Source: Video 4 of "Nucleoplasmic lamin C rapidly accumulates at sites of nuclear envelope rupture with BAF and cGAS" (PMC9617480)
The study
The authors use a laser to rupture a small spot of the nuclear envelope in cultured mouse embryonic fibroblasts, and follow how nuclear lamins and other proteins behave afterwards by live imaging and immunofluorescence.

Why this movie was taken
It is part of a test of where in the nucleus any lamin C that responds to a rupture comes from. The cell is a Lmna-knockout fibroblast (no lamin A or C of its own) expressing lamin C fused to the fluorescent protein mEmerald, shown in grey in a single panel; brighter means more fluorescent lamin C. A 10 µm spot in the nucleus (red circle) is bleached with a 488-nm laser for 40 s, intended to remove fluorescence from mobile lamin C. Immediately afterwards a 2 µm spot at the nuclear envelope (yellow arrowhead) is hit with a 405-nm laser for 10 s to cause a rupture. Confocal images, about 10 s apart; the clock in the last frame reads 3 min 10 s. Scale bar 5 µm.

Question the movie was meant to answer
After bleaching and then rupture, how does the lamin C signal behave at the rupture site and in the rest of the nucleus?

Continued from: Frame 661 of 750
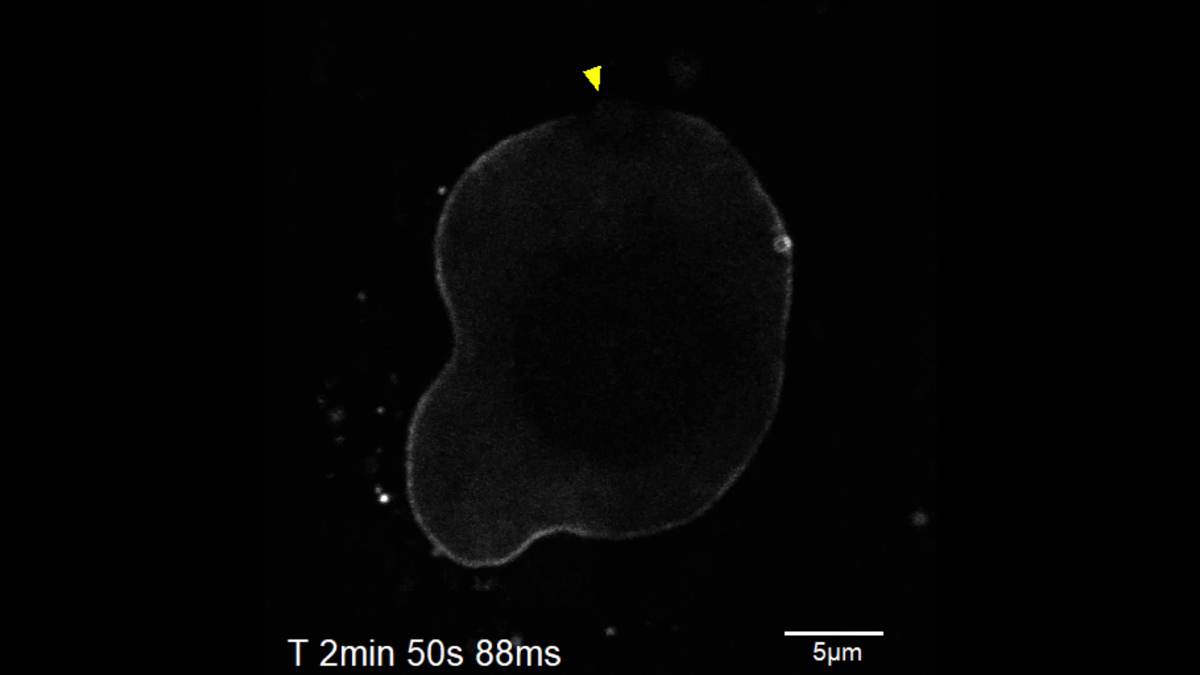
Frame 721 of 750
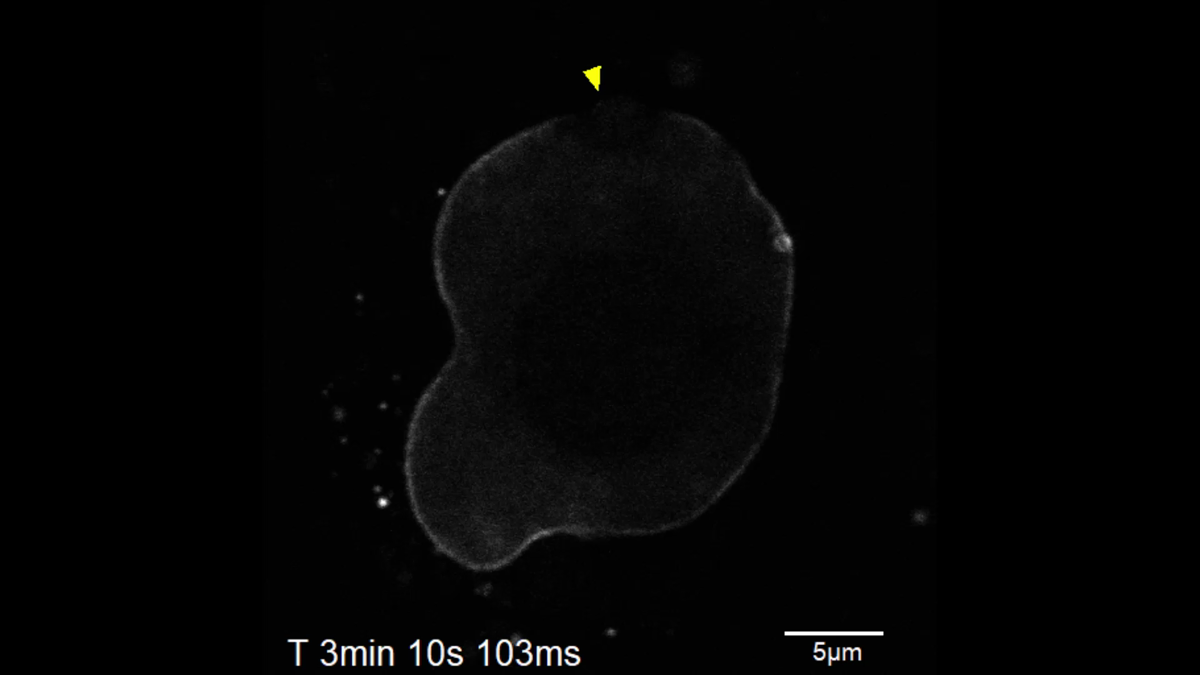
Lamin C ends the recording without a visible patch at the damaged envelope. At 3 min 10 s the lamina on either side still stops short of the target, and a dim dome 2 to 3 µm wide spans the gap, standing about 1 µm above the line joining the cut ends. It bulges a little farther than before without gaining a lamin C edge, so this looks like slow outward movement of soft nuclear content rather than accumulation.

The nucleus itself is changing shape a little. Over 20 s the shoulder between the small bright ring and the gap has dented inward by about 0.3 µm, while the flank below the ring stays still. The far lobe looks slightly more pointed, though the lamina there also blurs, so focus may contribute. The cross-section barely changes, which fits local cytoskeletal force better than further loss of volume.

Overall, assembled lamin C stayed largely in place and did not visibly repair the gap. Because an unbleached nucleus builds a bright patch well within this time, the result supports a mobile nucleoplasmic source whose molecules were bleached. This movie alone still cannot distinguish unseen recruitment from none.

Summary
Lamin C in this fibroblast nucleus exists as filaments in the lamina and as an abundant nucleoplasmic pool; before bleaching, both were bright and the envelope looked intact. After 40 s of bleaching in the central circle, nearly all signal in the circle and about 70% in the far lobe was gone, while a thin, continuous lamina persisted at roughly half its former brightness. Most of the interior lamin C therefore probably diffused through the beam and lost its fluorescence, whereas assembled lamin C largely stayed put.

The 405-nm laser then opened a 4–5 µm gap in visible lamina by 20 s, through damage, bleaching or both. The notch in the adjacent nucleoplasm refilled mostly within 10 s, but only partly. A small dome formed in the gap. A weak lamin C edge on it peaked near 90 s, at about a third of the brightness of the neighbouring lamina, and then faded while the dome persisted and bulged slightly farther. The cut lamina never advanced; on the side toward the small bright ring it dimmed and drew back. The lamina elsewhere faded slowly, and the nuclear cross-section shrank by about 3%, mostly before 140 s.

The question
Largely answered. Nucleoplasmic lamin C stays dim after bleaching (frame 121 compared with frame 1), the peripheral lamina remains visible, and no bright lamin C patch forms at the rupture site through 3 min 10 s (frames 211 to 721), apart from the faint, transient edge near 90 s. Visible lamina thus does not noticeably supply the site. In the companion movie of an unbleached wild-type nucleus, the nuclear import reporter drops by about half within 20 s, confirming rupture, and lamin C builds a patch over three times as bright as the nucleoplasm by 50 s and about five times by 3 min. The missing patch here therefore fits a response drawn from the mobile nucleoplasmic pool, made invisible by bleaching. An independent study reached the same conclusion: bleaching that pool before rupture greatly reduced lamin C accumulation (PMC8909658). This movie has no leakage reporter, so it cannot itself confirm rupture, and the companion cell has its own lamins A and C; an unbleached Lmna-null nucleus with a leakage reporter is the closest control.

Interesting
1. A dark disc matching the bleached circle keeps its border for over three minutes (frames 121 to 721), after the mobile remainder had already evened out. Some residual lamin C signal probably exchanges very slowly, either in nucleoplasmic assemblies or in lamina above and below focus. I am fairly confident of slow exchange, unsure of its location. Z-stacks, with FRAP and fluorescence correlation spectroscopy, would separate these.

2. A dome 2–3 µm wide spans the lamina gap and bulges outward, with a brief lamin C edge near 90 s (frames 391 to 721). It could be a small herniation of chromatin or nucleoplasm where the lamina is weak, with residual fluorescent lamin C collecting on it. I am fairly sure of the dome, less sure of what it contains. Labelled histone H2B, BAF, an inner-membrane marker and a nuclear-localised reporter would test herniation and recruitment.

3. The flank below the small bright ring draws in by about half a micrometre before 110 s, then the shoulder between ring and gap flattens and dents (frames 481 to 721). Content loss after rupture or cytoskeletal force could cause this. I am confident of the shape change, unsure of the cause. Volume imaging of ruptured and bleach-only nuclei, with and without actomyosin inhibition, would help.

